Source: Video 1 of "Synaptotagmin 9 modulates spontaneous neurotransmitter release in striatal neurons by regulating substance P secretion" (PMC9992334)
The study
The authors culture cortical, hippocampal and striatal neurons from newborn mice with or without synaptotagmin 9 (SYT9), a calcium-binding protein of secretory vesicles, and test what it does in neurotransmitter and neuropeptide release.

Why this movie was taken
It is an example of the optical release assay in a wild-type striatal neuron, 14-18 days in culture. Neurons were sparsely transfected with substance P fused to pHluorin (SP-pH), a neuropeptide reporter for dense core vesicles, plus a cytosolic red marker used to find cells. One greyscale panel, understood to be the SP-pH channel. pHluorin is dim at acidic pH, as inside these vesicles, and bright at neutral pH. Widefield epifluorescence, 40x objective. Clock printed in seconds, 1 to 90 s, about 1 s per frame. Electrical stimulation (16 trains of 50 pulses at 50 Hz) runs from 10 to 34 s; ammonium chloride, which neutralises acidic compartments, is added at 80 s. Scale bar 40 µm.

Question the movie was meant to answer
Does SP-pH fluorescence change during the recording, and if so where, when and for how long?

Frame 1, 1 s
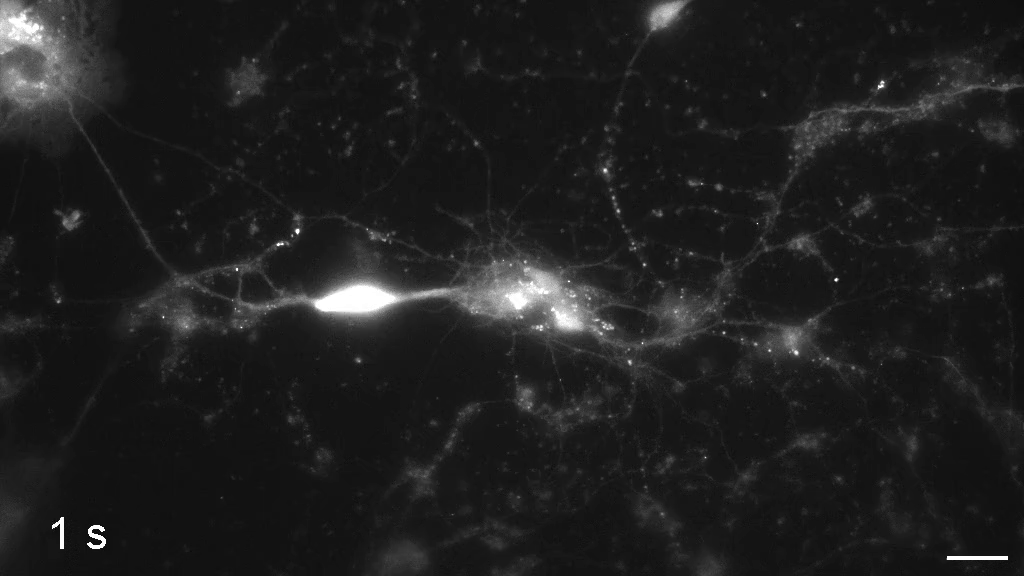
The neuron makes substance P-pHluorin in its soma, packs it into dense core vesicles at the Golgi, and ships these along axon and dendrites. The vesicles' proton pump keeps the lumen acidic, so stored reporter is largely quenched. In neurons generally, dense core vesicles fuse reluctantly, needing the calcium build-up of repeated high-frequency bursts, which is why 16 trains at 50 Hz will be used. When a fusion pore opens, protons escape and the reporter should brighten. It should then dim if the peptide diffuses away, or if the pore recloses and the vesicle reacidifies. Ammonium chloride will later unmask the vesicles still holding cargo, giving the pool against which release is judged.

At 1 s the neurons are unstimulated, so this is baseline. A spindle-shaped soma already saturates, probably because newly made reporter sits in the near-neutral ER and early Golgi; release there could not be read. A broader neighbouring cell holds bright clumps, possibly Golgi or lysosomal material. Fine neurites carry scattered puncta, which could be incompletely quenched vesicles, surface reporter or autofluorescence; brightness alone cannot separate them. Many acidic vesicles are presumably present but unseen, and the thin processes are where fusion should be easiest to detect.

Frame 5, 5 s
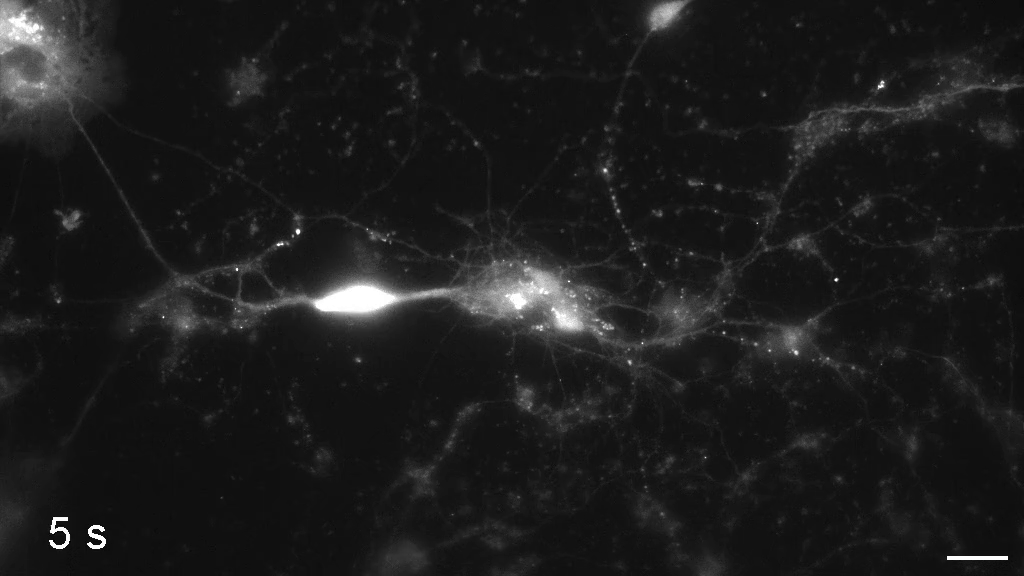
The neurons remain at rest, and SP-pH shows no clear release between 1 and 5 s: no punctum appears or flares along the neurites and then stays bright. This fits dense core vesicles holding their cargo acidic until calcium rises, although an opening much shorter than the roughly 1 s sampling, or a faint one, could be missed. Any overall dimming is slight and shared across the field, more like bleaching than vesicles changing pH.

The bright puncta also hold their places, including the beaded row along the thin process descending from the upper soma; most shift by only about 0.1 µm. In mouse hippocampal neurons, moving dense core vesicles averaged about 0.2 µm/s (PMC4341531), so a travelling one should have gone nearly a micrometre in this time. These puncta are therefore probably parked at varicosities, or are lysosomal or surface material; well-quenched vesicles could still be moving unseen. This steadiness gives a usable baseline, against which sustained brightening after 10 s would stand out.

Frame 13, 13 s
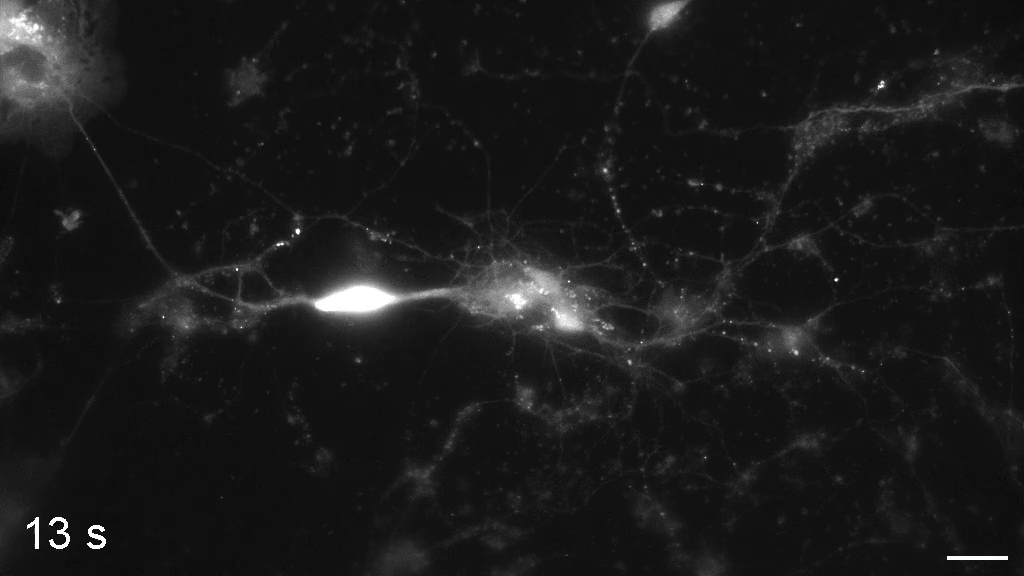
The first dense core vesicles are beginning to fuse. After about 3 s of stimulation, roughly two of the 16 bursts, about 20 SP-pH puncta have switched on and stayed lit since 11 s, compared with one or two per second at rest. They are scattered over fine branches below and beyond the broad cell and along the long process from the upper-left soma. Puncta that were already bright, on the beaded process and the branches beside the saturated soma, keep their places.

Calcium has presumably begun to enter with each burst, but this channel does not report it. A small start at the second burst fits dense core vesicles: in hippocampal neurons they needed more than the first 50 action potentials before the first one fused, and fusion peaked only after several bursts (PMC6187028). They often sit away from calcium channels, so residual calcium probably has to build up first.

The slight dimming shared by neurites and the surrounding haze was under way before 10 s, so it is probably bleaching rather than loss of peptide.

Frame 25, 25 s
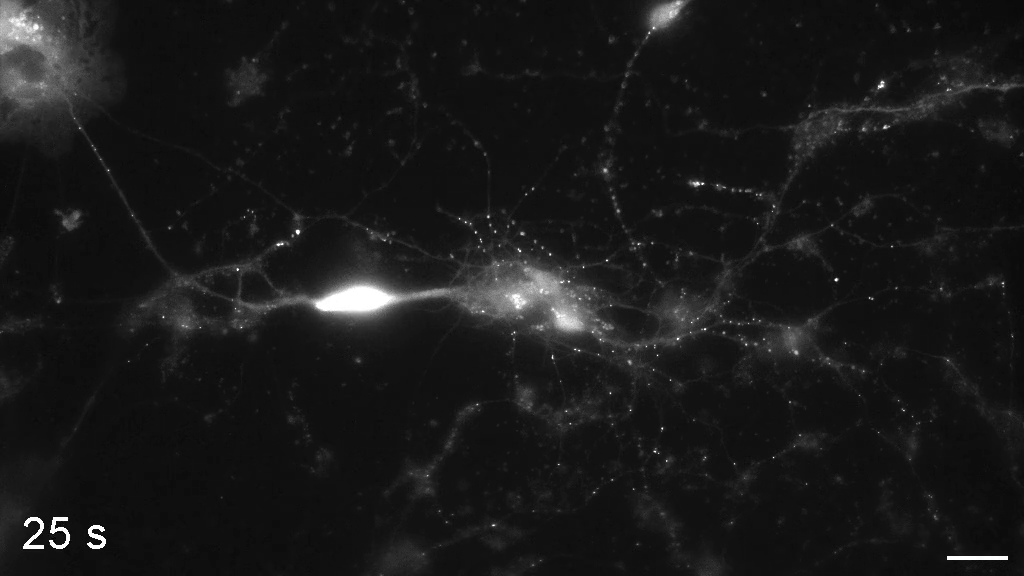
The neurons are now exocytosing dense core vesicles in large numbers, and many SP-pH puncta light up along the thin neurites. Recruitment climbs steeply from 14 s, after about three bursts, and is fastest around 16-20 s, on fine processes around the broad cell, on branches below it and along a short beaded neurite nearby, which brightens strongly. New sites then become rarer, and the total signal levels off at about 21-25 s. The steep rise after a slow start supports the idea that calcium must build up across bursts.

Each new spot is probably one or more vesicles whose fusion pore has opened, letting protons out. The sites already behave differently: roughly two in five have gone dark again by 25 s, some within 2-3 s, while the others stay bright in place. At the brief sites the peptide either escaped quickly or was recaptured by a vesicle that resealed and reacidified. At the lasting ones cargo may leave slowly through a narrow pore or cling to the membrane. Brightening alone does not prove the peptide has left. Scattered, stationary sites argue against transport or a general pH shift. The somata show no rise, though saturation could hide one.

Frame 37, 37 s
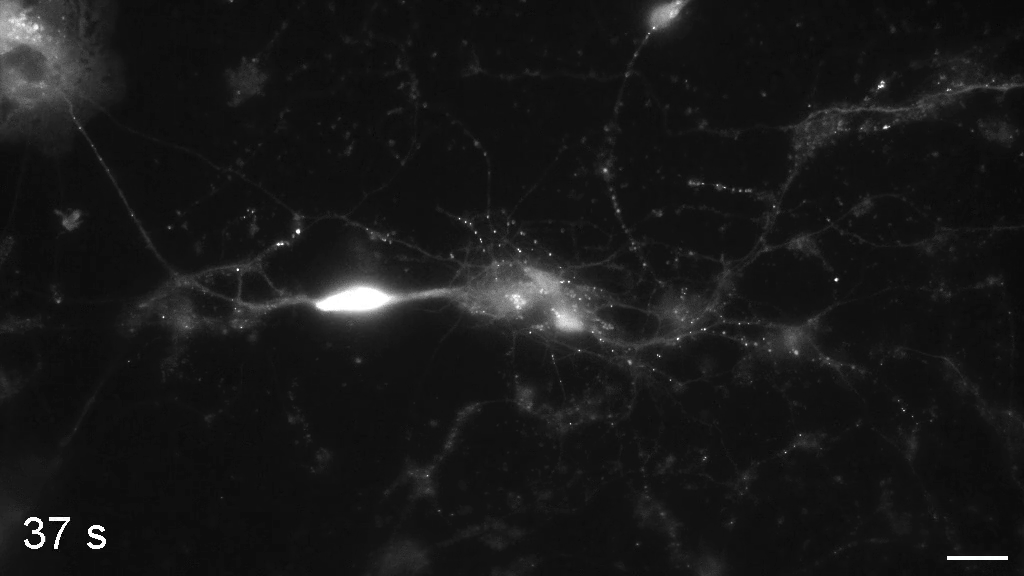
The neurons' release response is now waning: SP-pH puncta that lit up during the bursts keep going dark, and few new ones replace them. Of the sites lit at 25 s, about a fifth are lost by 31 s and about half by 37 s, with a distinct wave of fading at 32-36 s, around the end of stimulation at 34 s. New fusion had already slowed while bursts continued, so the vesicles ready to fuse may be largely used up, or calcium entry per burst may have fallen. The later wave may mark sites that repeated openings, or pores held open during the bursts, had kept lit until activity stopped.

Sites differ in duration. Most puncta on the fine branches below the broad cell are gone by 37 s, and the short beaded neurite has dimmed markedly, especially at its tip, while about half of the sites on processes around the broad cell persist. Bleaching cannot explain this, since somata and steady puncta lose less than a tenth of their signal over the same time. Each fading vesicle has probably either lost its peptide to the medium or resealed and reacidified with cargo inside; dimming looks the same either way. Ammonium chloride should re-brighten resealed vesicles that kept cargo. Lasting spots may hold slowly escaping peptide, though some were bright at baseline.

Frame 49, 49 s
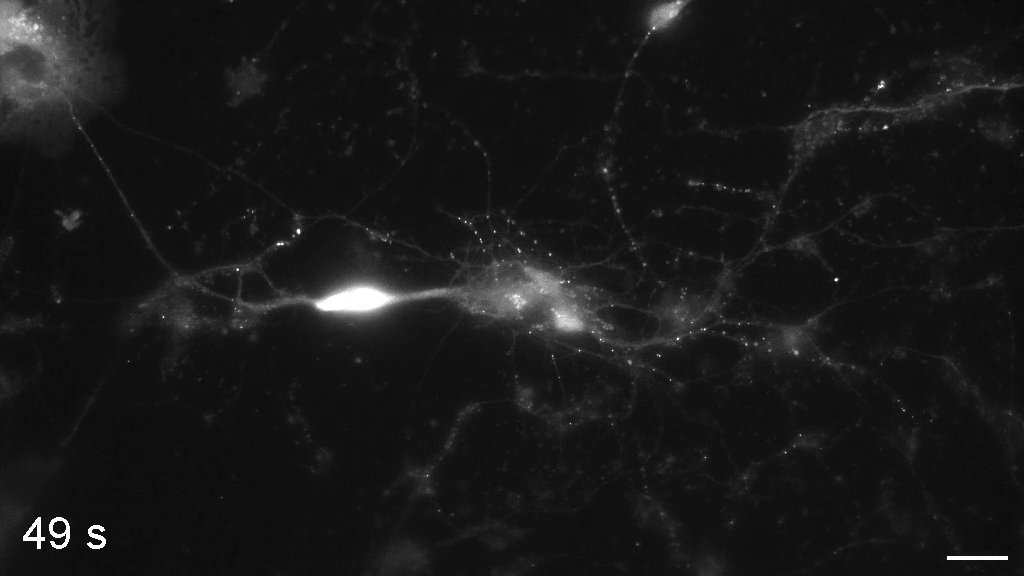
The neurons have largely settled after stimulation. SP-pH shows no clear new fusion between 37 and 49 s, and the remaining signal declines only slightly. The brightening is thus tied to the bursts, with no obvious tail of release 15 s after the last one. Residual calcium has presumably been pumped out or buffered below what dense core vesicles need, though this channel cannot show it.

A few puncta on the fine branches below and beyond the broad cell dim a little more, so the fast phase of fading was mostly over by 37 s. Puncta on processes around the broad cell and along the short beaded neurite stay lit in place. Those that appeared during stimulation probably still hold reporter at near-neutral pH, either in vesicles that have not reacidified or as peptide clinging to the surface. The bright spots on branches beside the saturated soma also hold steady; they are probably baseline material rather than release.

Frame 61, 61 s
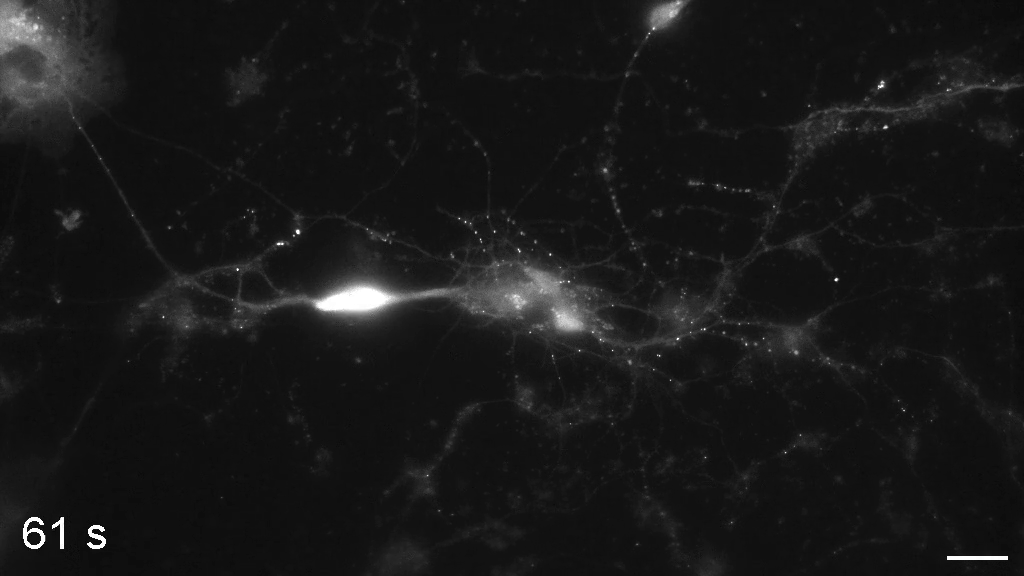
The neurons stay quiet between 49 and 61 s: no SP-pH punctum clearly appears and stays lit, and those remaining fade only slightly. With the last burst now 27 s past, this strengthens the case that release was driven by stimulation, with little spontaneous or delayed fusion at this sensitivity.

Many puncta on processes around the broad cell and along the short beaded neurite still hold their places. In other cells, resealed vesicles usually reacidify within seconds to tens of seconds, so sites lit by the bursts and still bright are becoming harder to explain by prompt resealing. Peptide held at an open pore or on the membrane is more likely, although slow proton pumping remains possible. The slight dimming extends to neurites and haze, so bleaching probably contributes.

Ammonium chloride should brighten these sites little if their reporter is already near neutral, but should reveal cargo in acidic vesicles, whether never fused or resealed.

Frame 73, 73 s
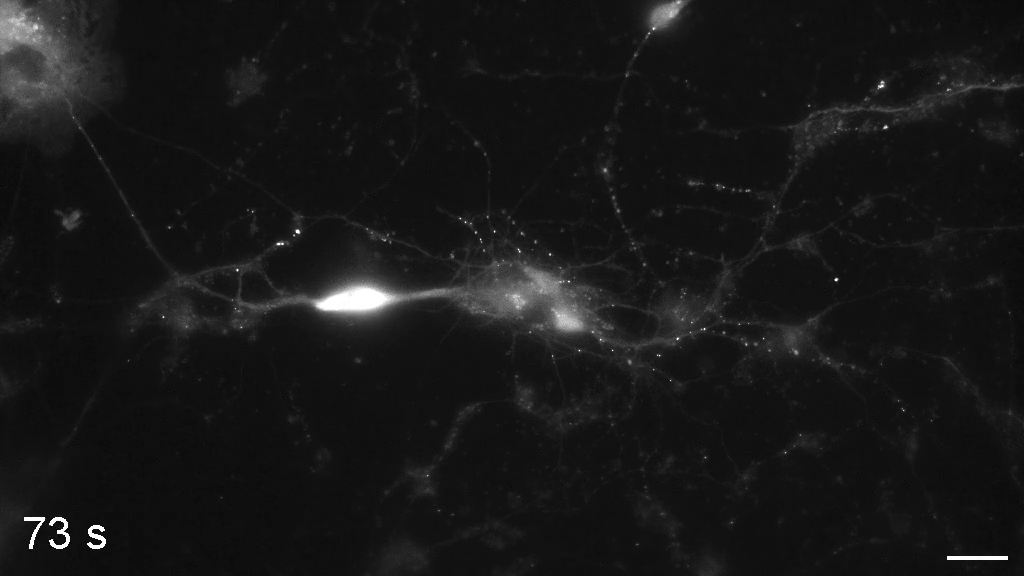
The neurons remain at rest between 61 and 73 s: no SP-pH punctum clearly lights up and stays lit, now 39 s after the last burst. Many sites on processes around the broad cell and along the short beaded neurite still hold their places with little further loss. What loss there is resembles that of puncta that were bright before stimulation, so bleaching can account for it, and these sites give no sign of reacidifying or emptying over these 12 s.

The release signal therefore has two parts: a fraction that faded within seconds, and one lasting tens of seconds. The lasting part probably includes peptide that leaves its fusion site slowly, perhaps because the dense core dissolves slowly, mixed with puncta already bright at baseline. The quiet state also gives a steady reference just before ammonium chloride at 80 s, so a sudden, widespread brightening then could be assigned to neutralised acidic stores rather than late fusion.

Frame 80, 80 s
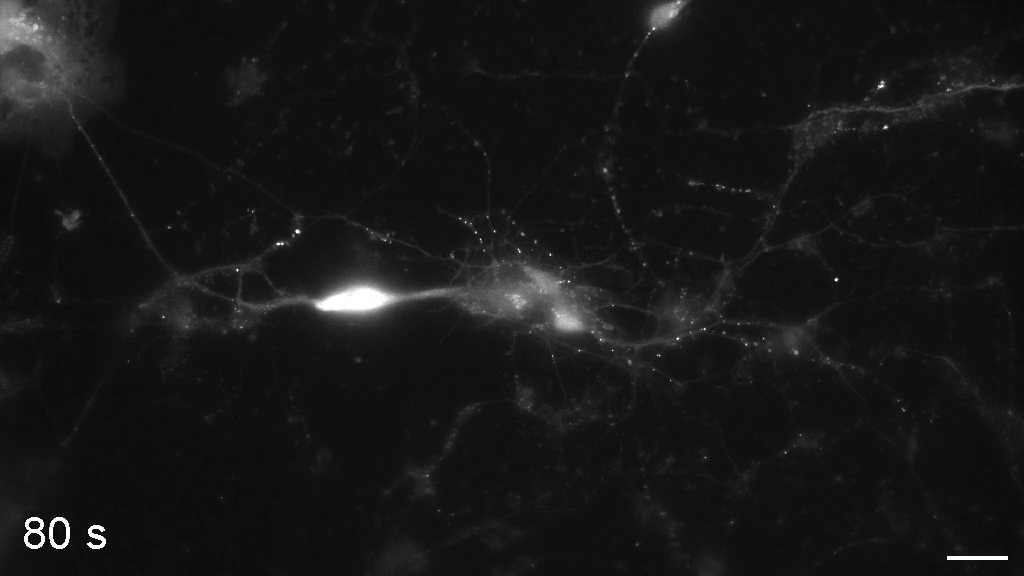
The neurons stay at rest between 73 and 80 s. No SP-pH punctum clearly lights up and stays lit, and the persistent sites on processes around the broad cell and along the short beaded neurite keep their places with almost no further loss. Those sites have now outlasted the final burst by about 46 s, which makes a slowly dispersing or membrane-bound peptide, or material bright from the start, more likely than vesicles caught partway through reacidifying.

Ammonium chloride is due at this moment, but neither somata nor neurites show the widespread brightening expected of neutralised stores. The solution has probably not reached the cells yet. Once it does, uncharged ammonia should cross vesicle membranes and bind protons inside, raising luminal pH without any fusion. The acidic pool therefore remains hidden, and this frame serves as the last reference before it is unmasked.

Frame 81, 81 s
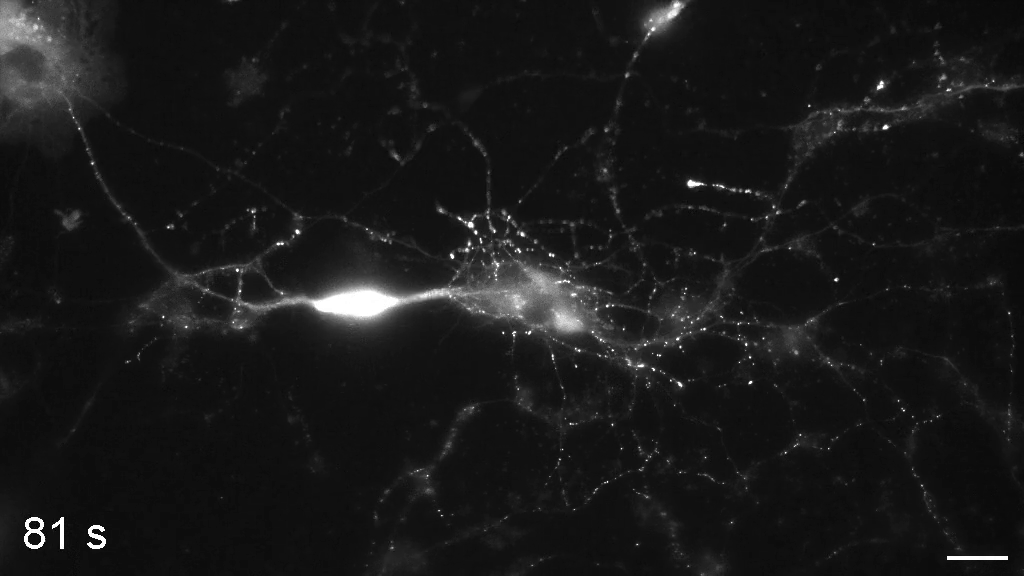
Ammonium chloride has now reached the neurons and is neutralising their acidic compartments. Within about 1 s, SP-pH lights up along neurites that were nearly dark at 80 s: dense strings of puncta outline the fine processes around the broad cell, the branches below it and the long process from the upper-left soma. Such a fast, widespread change fits ammonia binding luminal protons, whereas burst-driven fusion recruited scattered sites over several seconds. The rise is about three times the peak of the burst response, so the neurons still hold a large acidic store, probably mostly dense core vesicles. Lysosomes or endosomes carrying reporter may contribute.

Sites used during the bursts now give a test. Only about three in ten of those that had gone dark recover at least half of their burst brightness, which suggests that most had lost their reporter; the rest hold cargo in resealed or neighbouring vesicles. Most sites that had stayed lit brighten further, so acidic vesicles probably lie beside the exposed reporter, or that reporter was only partly neutralised. The short beaded neurite flares, especially at its tip, so it too kept acidic cargo.

Branches beside the saturated soma brighten, though their brightest puncta were already too bright to show a change. The broad cell's central clumps rise by only about 10-17%, no more than the cytoplasm around them, so they hold little strongly quenched reporter.

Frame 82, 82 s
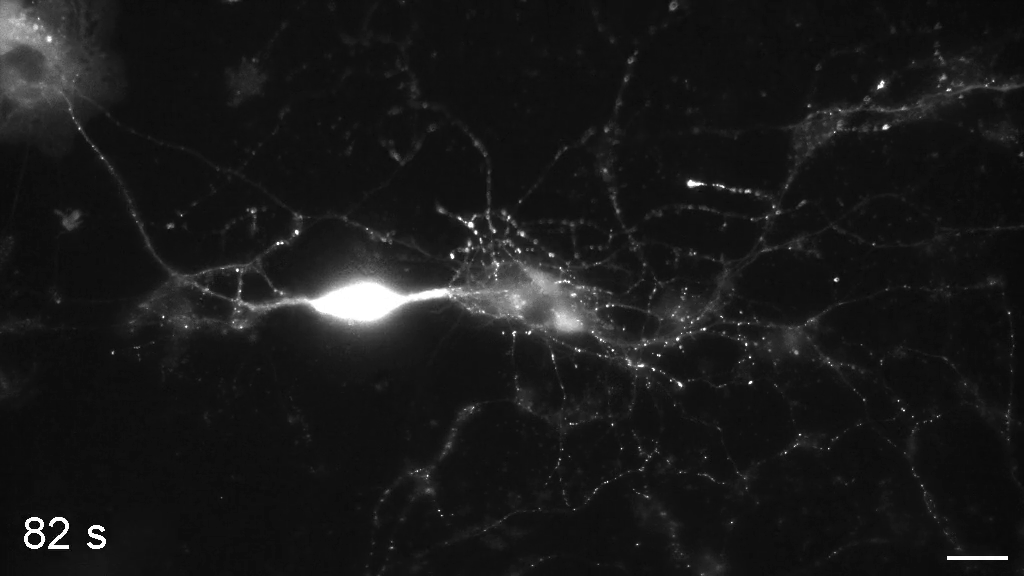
The saturated neuron is now the main responder. Between 81 and 82 s, SP-pH at the rim of its soma nearly doubles, and the smooth process reaching toward the broad cell, which had already brightened sharply at 81 s, reaches saturation. This diffuse rise, without separate puncta, suggests reporter in the ER and Golgi becoming less acidic as ammonia enters, with crowded somatic vesicles possibly contributing. Its larger bright outline may be glare, so it does not establish swelling.

Most puncta around the broad cell and on the branches below it gain little more, so their vesicles were probably neutralised largely within the first second.

The upper soma, from which the thin beaded process descends, disappears from its place together with the upper stretch of that process, while lower parts of the process keep their puncta. The incoming solution most likely dislodged this cell body, so its loss of signal is mechanical and cannot be read as release or reacidification.

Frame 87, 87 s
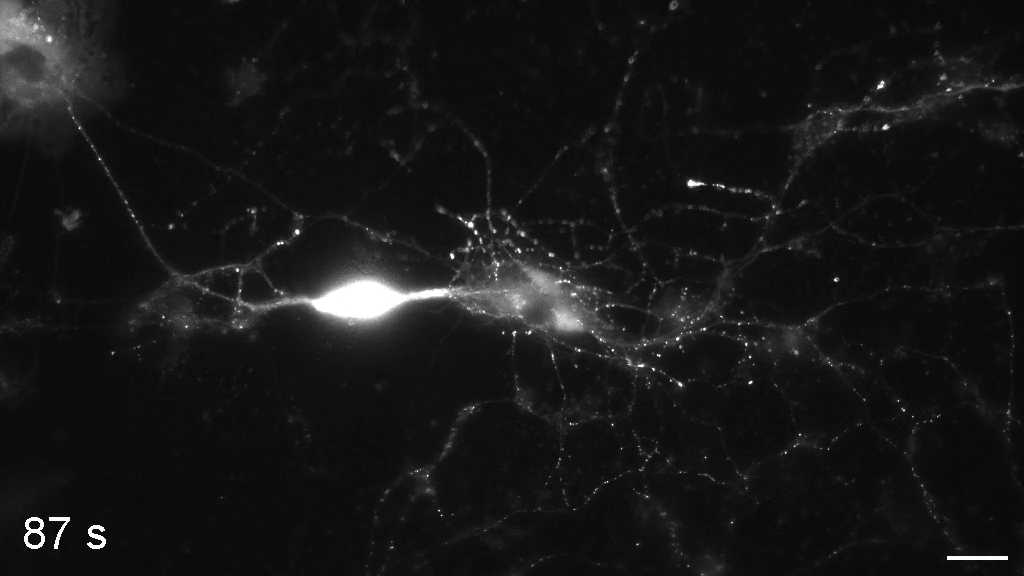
The neurons have reached a plateau in ammonium chloride: SP-pH puncta stay lit from 82 to 87 s around the broad cell, on the branches below it and along the short beaded neurite, losing only about 6% of their contrast. Ammonia has probably equilibrated across the vesicle membranes, holding the lumen near neutral despite the proton pump. Many sites lit by the bursts faded within seconds, whereas this unmasked signal persists, as expected if cargo remains enclosed in unfused or resealed vesicles.

With the acidic store now visible, I can also follow vesicles that were quenched before. Nearly all hold their places to within about a micrometre over these 5 s, so the store seems largely parked along the neurites rather than travelling, although the earlier bursts or ammonium itself might have slowed transport.

The rim of the saturated neuron's soma is steady and its processes on the side away from the broad cell dim slightly, so the visible rise was essentially complete by about 82 s; the soma and the process toward the broad cell are too bright to show any further change. The dark background also fades, faster than before ammonium, perhaps because the incoming solution replaces fluorescent medium.

